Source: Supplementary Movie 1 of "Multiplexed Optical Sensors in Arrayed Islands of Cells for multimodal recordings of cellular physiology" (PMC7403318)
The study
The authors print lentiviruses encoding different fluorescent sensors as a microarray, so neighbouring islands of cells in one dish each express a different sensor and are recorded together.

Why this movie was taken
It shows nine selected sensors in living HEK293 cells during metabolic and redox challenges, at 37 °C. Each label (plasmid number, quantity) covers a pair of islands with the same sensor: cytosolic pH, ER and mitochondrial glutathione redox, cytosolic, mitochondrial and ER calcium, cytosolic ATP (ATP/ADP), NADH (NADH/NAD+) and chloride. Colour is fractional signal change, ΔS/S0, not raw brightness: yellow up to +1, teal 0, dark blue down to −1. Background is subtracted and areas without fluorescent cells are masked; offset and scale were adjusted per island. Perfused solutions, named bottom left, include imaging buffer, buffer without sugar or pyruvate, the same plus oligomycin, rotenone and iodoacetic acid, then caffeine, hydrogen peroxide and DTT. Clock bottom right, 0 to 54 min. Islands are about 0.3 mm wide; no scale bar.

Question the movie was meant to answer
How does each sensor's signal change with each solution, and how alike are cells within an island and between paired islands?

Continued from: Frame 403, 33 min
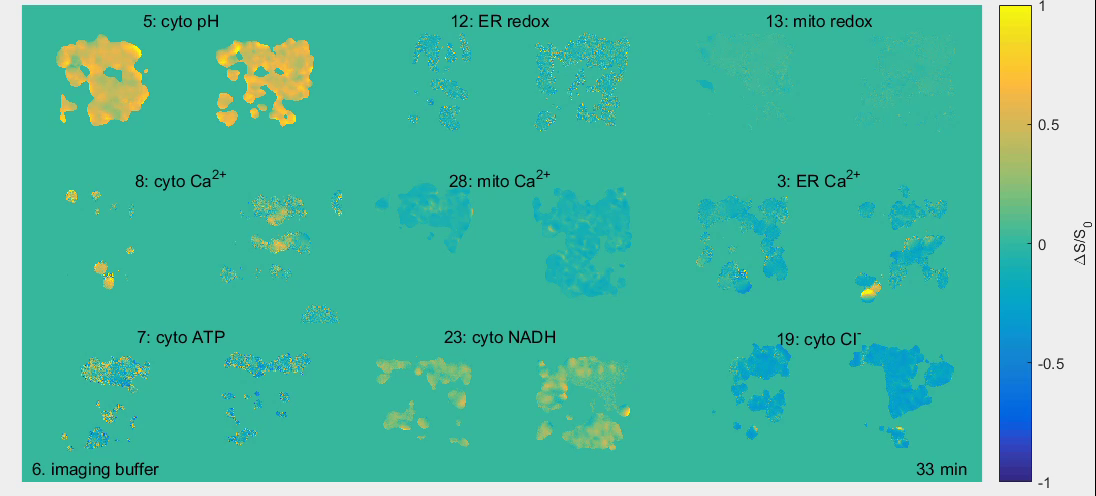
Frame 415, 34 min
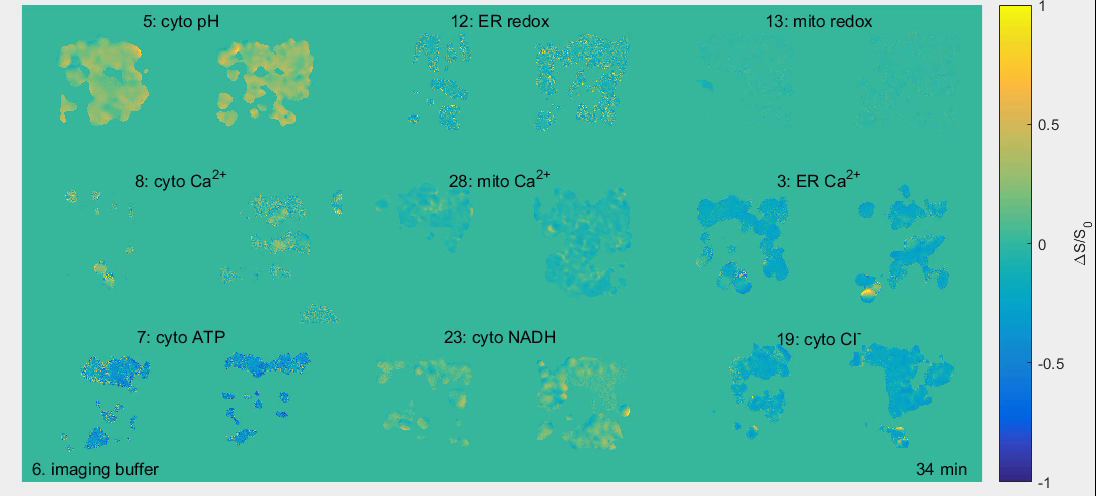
The cells keep acidifying from their alkaline peak, probably because pyruvate is still entering with protons. Cytosolic pH drops from about +0.5 to +0.2, with the right island still slightly behind. NADH drains more slowly, from about +0.16 to +0.07, as if the lactate dehydrogenase reaction is approaching a new balance between pyruvate and lactate.

Cytosolic calcium now falls clearly, with the high clusters losing most of their elevation. ER calcium slips to about −0.2, so cells are probably extruding calcium or admitting less rather than refilling stores. Mitochondrial calcium edges up toward zero and chloride rises, the same opposition to pH seen at the first refuelling; recovered mitochondrial uptake is therefore unproven, especially since rotenone and oligomycin wash out poorly.

ATP/ADP falls fastest, to about −0.35, with pH still above baseline. At the same pH during the first refuelling its signal was near zero, so a loss of energy beyond the pH effect is likely. Clearing calcium would be hard for starved pumps, however, and sensor drift remains possible. Mitochondrial redox stays flat.

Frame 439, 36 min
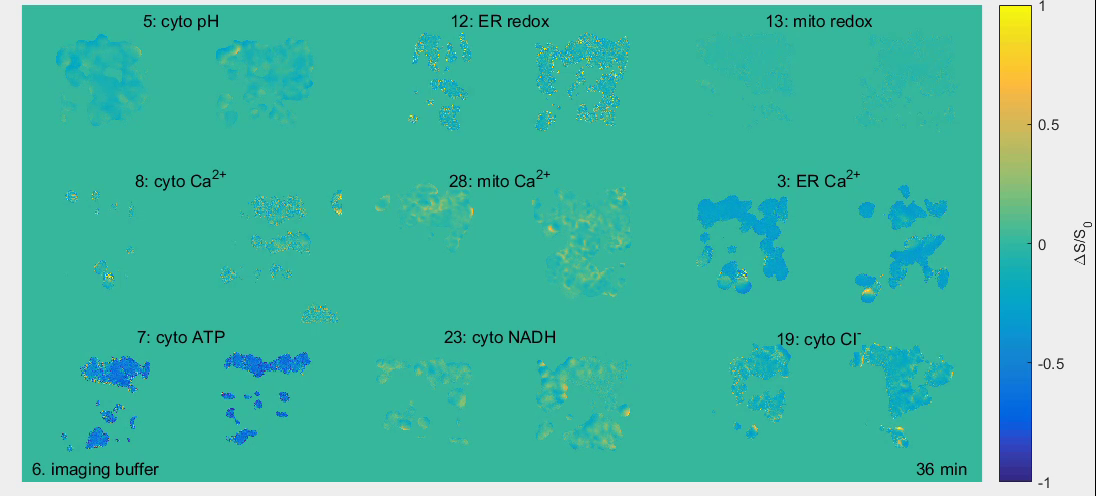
The cells now return to roughly their starting cytosolic pH, falling steadily from about +0.2 to slightly below zero. The left island still leads and both nearly converge. Pyruvate entry with protons could drive much of this. Because the fall continues, some acid may also come from glycolysis that IAA did not fully block, or from net ATP hydrolysis.

NADH eases almost to zero, about +0.02, only a little above its level after the first refuelling. Pyruvate can therefore reset cytosolic redox whether or not complex I has recovered.

Cytosolic calcium drops to baseline scatter in the former high clusters, without ER calcium rising (about −0.28). Reduced entry or working plasma-membrane pumps fits better than store refilling, though acid may dim the sensor. Mitochondrial calcium climbs just above zero and chloride rises toward −0.1, again opposing pH.

ATP/ADP reaches about −0.55 to −0.6, already as low as at 18 min, when pH was clearly more acidic. This supports real energy loss, though drift could contribute. Mitochondrial redox remains flat.

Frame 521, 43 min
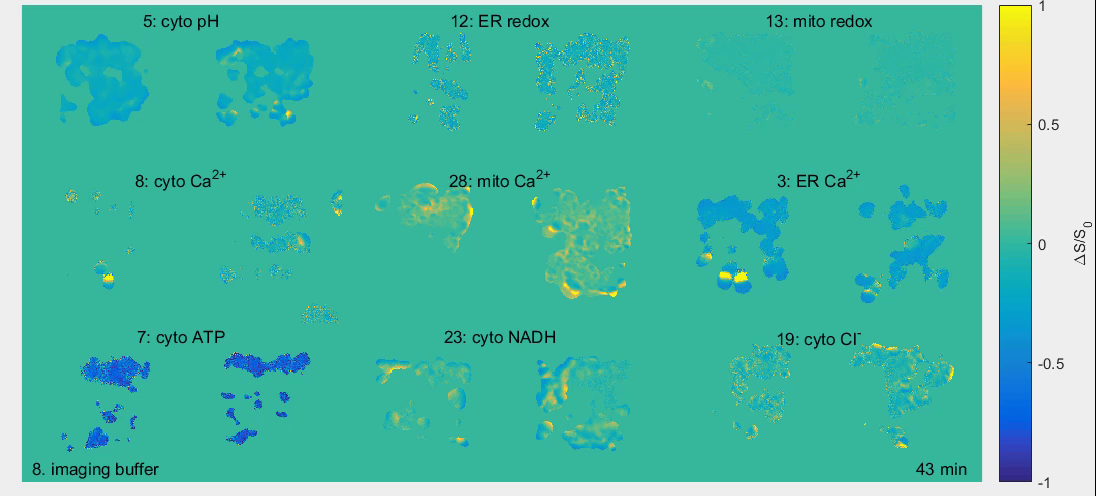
The cells return to the acidic state of the first refuelling, but look energetically poorer. Cytosolic pH levels at about −0.2 by 40 min, yet ATP/ADP slips on to about −0.7 to −0.8. Along the whole acid fall, it ran roughly 0.2 below the first refuelling at matched pH. That favours lasting energy loss, probably from poorly reversible blockers, although sensor drift remains possible.

Mitochondrial calcium rises only to a median near +0.08 and chloride approaches zero, again opposing pH. NADH stays close to zero. ER redox has drifted down about 0.1 since the block, a small change in a noisy sensor.

Some cells now probably round up or shift, perhaps because ATP shortage weakens volume control and adhesion. Bright bands beside dark edges grow steadily across unrelated sensors, and two ER calcium cells pair bright and dark halves, as displaced cells would against S0, so these are not calcium surges.

Caffeine was present for only about 40 s before 43 min. It brought no widespread cytosolic rise or ER loss at ten-second sampling, consistent with few ryanodine receptors, but the exposure was brief and these cells were already poisoned. A slight NADH rise also appears at other solution changes, so it is not a caffeine response.

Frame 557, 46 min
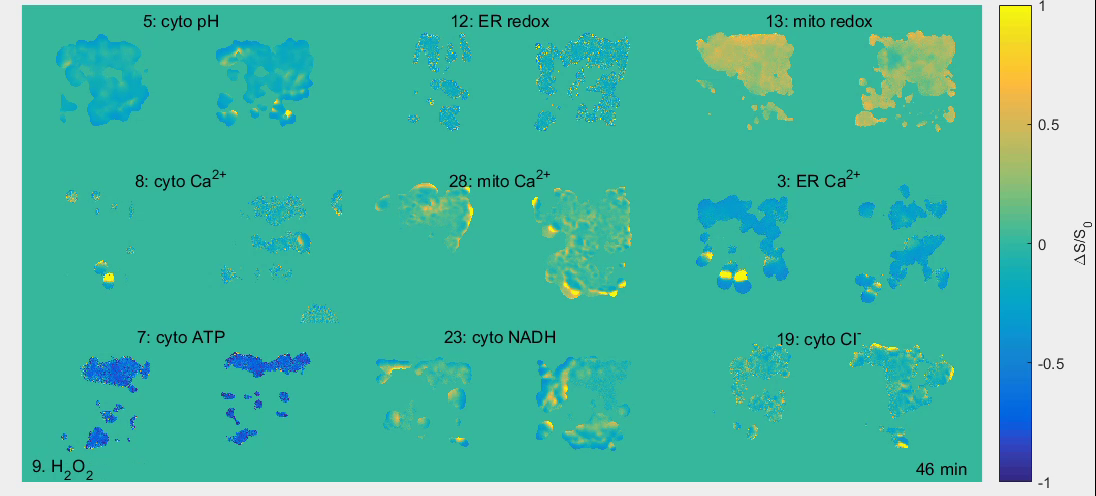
Hydrogen peroxide rapidly oxidises the mitochondrial glutathione pool, as the mitochondrial redox signal jumps from near zero to about +0.3 within roughly ten seconds of its arrival. Peroxide probably crosses the membranes and is consumed by glutathione peroxidases, so GSSG forms faster than glutathione reductase and NADPH can restore GSH; poisoned respiration may slow that repair. Direct oxidation of the sensor's thiols is possible too. Both islands start together, but one patch inside the right island is still near zero while margins and small outlying clusters have reached about +0.4. Crowded cells probably break down peroxide and shield one another for a few seconds, though uneven solution arrival would look similar. The sensor clearly works, so its earlier flatness suggests that the metabolic block largely spared mitochondrial thiols.

The cells' ER redox signal shows no matching rise, as expected where glutathione is already more oxidised, although its noise could hide a small one. Cytosolic pH, ATP/ADP and ER calcium do not jump with peroxide, arguing against a pH artefact or immediate general collapse. Cytosolic pH had already begun creeping up in buffer, from about −0.2 to −0.15, so that drift is not a peroxide effect.

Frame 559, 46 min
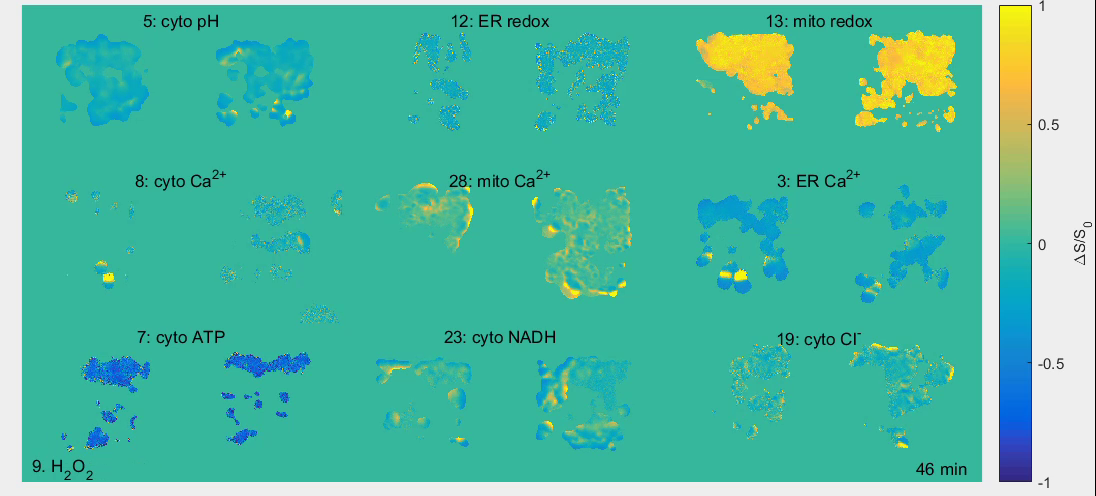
Mitochondria keep losing ground to peroxide: their glutathione redox signal more than doubles in about ten seconds, from roughly +0.3 to +0.8, so oxidation still outpaces repair by NADPH-dependent glutathione reductase. The highest cells now approach the top of the display, so a later plateau there could be clipping rather than a fully oxidised pool.

The slow patch inside the right island has now nearly caught up with its margins, so its cells were delayed rather than protected, whether by local peroxide breakdown or by slower solution arrival. The right island ends slightly higher, a small difference that per-island scaling could produce.

The cells' ER redox, pH, calcium, ATP/ADP, NADH and chloride signals hardly change. The visible response is therefore still confined to mitochondrial thiols, with no sign of peroxide-triggered calcium release or further energy loss.

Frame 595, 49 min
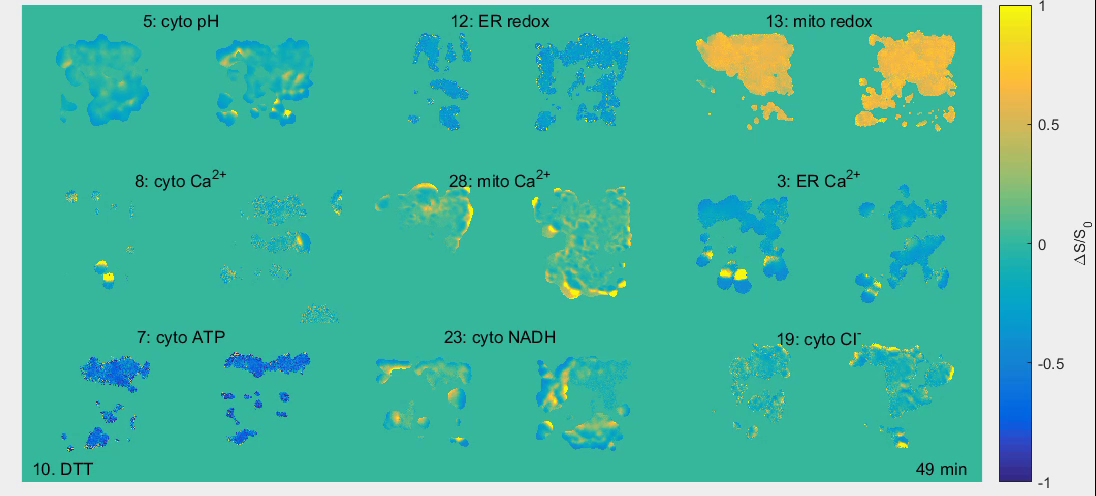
DTT reverses the thiol challenge in both compartments, pulling mitochondria back toward their reduced state and pushing the ER below its own baseline. Under peroxide, mitochondrial redox reached about +0.85 within another ten seconds, then held there. Oxidation may have balanced NADPH-driven repair, but a saturated sensor would look alike, and the brightest cells lie close to the display limit. The ER sensor meanwhile rose slowly by about 0.1, to near zero over three minutes, so peroxide probably oxidised the lumen slightly and late.

Within ten to twenty seconds of the switch, mitochondrial redox falls to about +0.6, evenly across both islands. ER redox drops to about −0.33. DTT crosses membranes and probably reduces glutathione disulfide, and perhaps the sensors' own thiols; peroxide washout may help in mitochondria but cannot explain the ER overshoot. The ER sensor therefore works, and its weak peroxide response fits a lumen already oxidised at rest.

Calcium, NADH and chloride stay essentially steady. Cytosolic pH continues a slow climb to about −0.1, with ATP/ADP edging up beside it, so ER reduction causes no immediate calcium loss.

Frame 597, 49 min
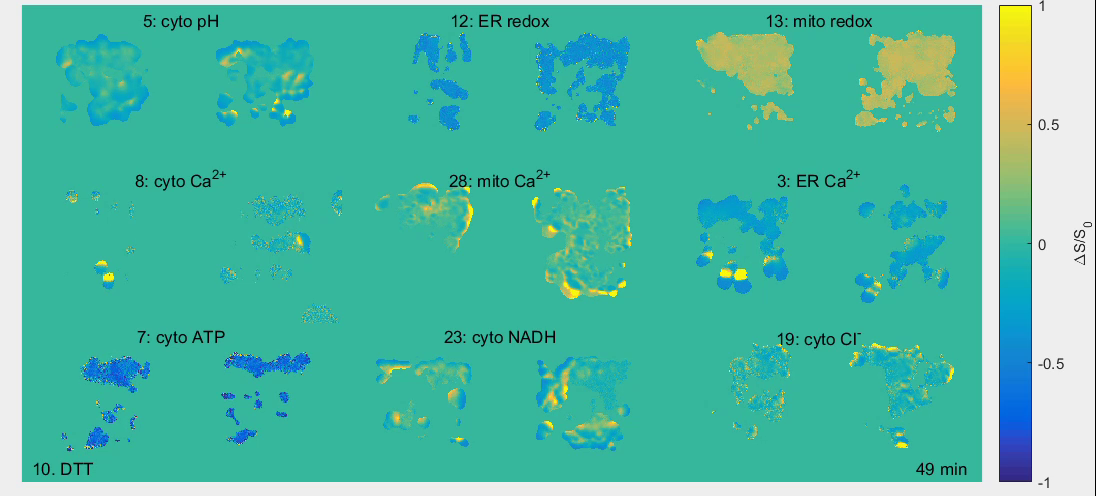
Mitochondria continue to regain reduced glutathione in DTT, with their redox signal falling from about +0.6 to +0.4 in both islands together. They are now more than halfway back from the peroxide plateau, but still more oxidised than at rest. The responsive signal also shows that peroxide did not lock the sensor in its oxidised form.

The ER pool slips only a little further, to about −0.45, so most of its reduction came earlier. Its glutathione, or its sensor, may be nearing the reduced limit, whereas mitochondria still have disulfides to clear. DTT probably acts alongside NADPH-driven glutathione reductase and peroxide washout there, and their shares cannot be separated here.

The cells' ER calcium stays near −0.3 without a cytosolic rise, so ER reduction still triggers no visible calcium release. Cytosolic pH, ATP/ADP, NADH and chloride remain essentially steady, keeping the response specific to thiols: DTT restores glutathione redox without a visible recovery in the ATP/ADP signal.

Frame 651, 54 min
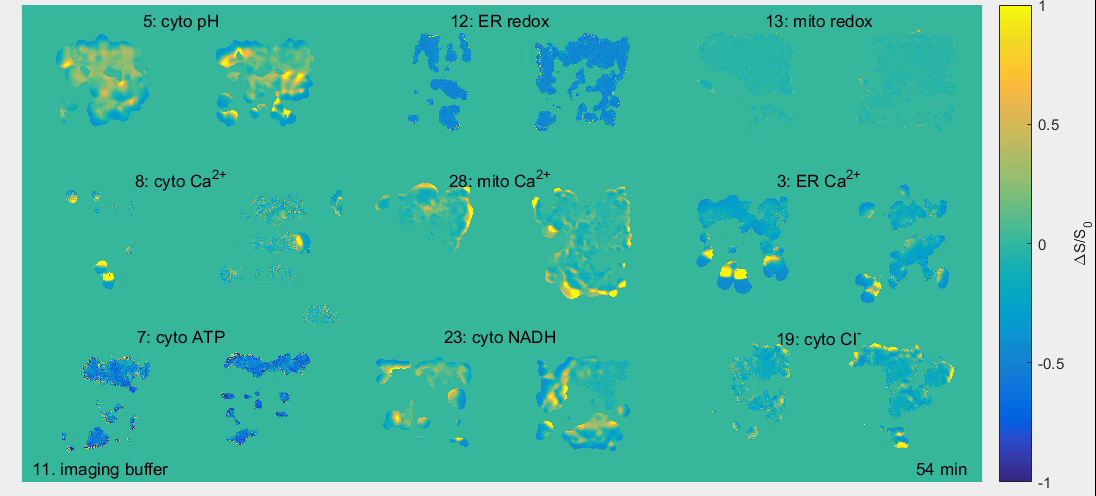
Mitochondria finish recovering, with their glutathione redox signal falling from about +0.4 to zero by 50.5 min and settling just below its start by 51 min. This small undershoot suggests the resting pool was already almost fully reduced, leaving DTT little further to remove. Their reduced state persists after DTT is withdrawn at about 52 min.

The ER stays strongly reduced, near −0.46, and does not rebound in under two minutes of buffer. In HeLa cells, oxidised Ero1α complexes reform within 3 min of DTT washout and the normal pattern returns within 10 min (PMC3638393), so the movie ends too early to call this recovery slow; residual DTT is another possibility.

Cytosolic pH climbs from about −0.1 to a median near +0.1, and to +0.3 or more in bright interior bands, beginning well before washout. Persistent IAA block could be lowering acid production. Island margins stay lower, as they would if cells contracted away from their old outline, so movement and sensor drift inflate the interior values. Mitochondrial calcium and chloride ease slightly while ER calcium and ATP/ADP edge up, again the pH-linked pattern, so energy recovery is unproven. NADH and cytosolic calcium stay steady.

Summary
HEK293 cells link fuel use, pH, calcium and thiol redox: glycolysis and respiration supply ATP, lactate dehydrogenase couples NADH to pyruvate, and each organelle holds its own calcium and glutathione state. In imaging buffer the cells drifted acid until fuel withdrawal at 2 min 40 s reversed the drift: NADH peaked at 6-7 min and cytosolic pH rose above zero. Refuelling (about 13 min) undid this by 18 min, after a brief alkaline step. Withdrawal with oligomycin, rotenone and iodoacetic acid (about 23-33 min) first lowered mitochondrial calcium and chloride, then raised cytosolic calcium in many cells, then raised pH to about +0.7 and NADH to +0.7-0.75, probably through lactate oxidation. From 32 min 40 s, restored fuel halved NADH within half a minute, before pH fell. ATP/ADP then ran about 0.2 lower than in the first refuelling at the same pH, suggesting but not proving lasting energy loss. About 40 s of caffeine gave no visible calcium change. Peroxide oxidised mitochondrial glutathione within about 20 s from 46 min. From about 49 min, DTT reversed this within two minutes and reduced the ER, which stayed reduced at 54 min.

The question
The movie answers this partly. Redox responses are clearest: peroxide raises mitochondrial redox to about +0.85 (46 min) and ER redox only slightly and slowly, and DTT lowers both (49-54 min). NADH and pH rise during both withdrawals and fall on refuelling (8, 18, 30, 33-36 min). ATP/ADP, chloride and perhaps the calcium signals are hard to interpret because they often follow or oppose pH. Caffeine remains unresolved, as exposure was short and the cells were already poisoned. Paired islands usually agree in direction and approximate size. Their main difference is timing: pH lags between and within islands in both withdrawals (4-12 and 26-31 min), from separate foci, whereas NADH on refuelling and the peroxide response change within seconds to tens of seconds. Slow bath exchange is therefore an unlikely cause of the pH lag. Cells within islands are alike for mitochondrial redox, apart from a ten-second lag in one dense patch, but patchy for cytosolic calcium and NADH. Weak-signal scatter, late movement and per-island scaling limit finer comparison.

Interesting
First, NADH rises under iodoacetic acid and drops before pH when pyruvate returns (30-33 min). Cytosolic redox may be set largely by lactate and pyruvate, as shown in HepG2 cells (PMC7902596). I am moderately confident. Inhibiting lactate dehydrogenase or MCTs, or restoring pyruvate or glucose alone, would test this.

Second, under the blockers mitochondrial calcium falls from about 23.5 min, cytosolic calcium rises from about 24.5 min and the alkaline surge follows from about 25 min, without ER calcium loss. Weaker mitochondrial uptake, with entry or failing extrusion at the plasma membrane, may explain it. Confidence is low to moderate, because pH affects sensors and cells differ. Calcium-free buffer, clamped pH and a membrane-potential dye would help, as would adding each inhibitor separately.

Third, ATP/ADP is lower after the block than before it at every matched pH on the acid fall (33-41 min), yet cytosolic calcium returns to baseline. Cells may keep enough ATP to extrude calcium despite a lasting deficit, or the sensor may have drifted. Confidence is low to moderate. A pH-corrected ATP sensor, and a recording without blockers to measure drift, would separate these.

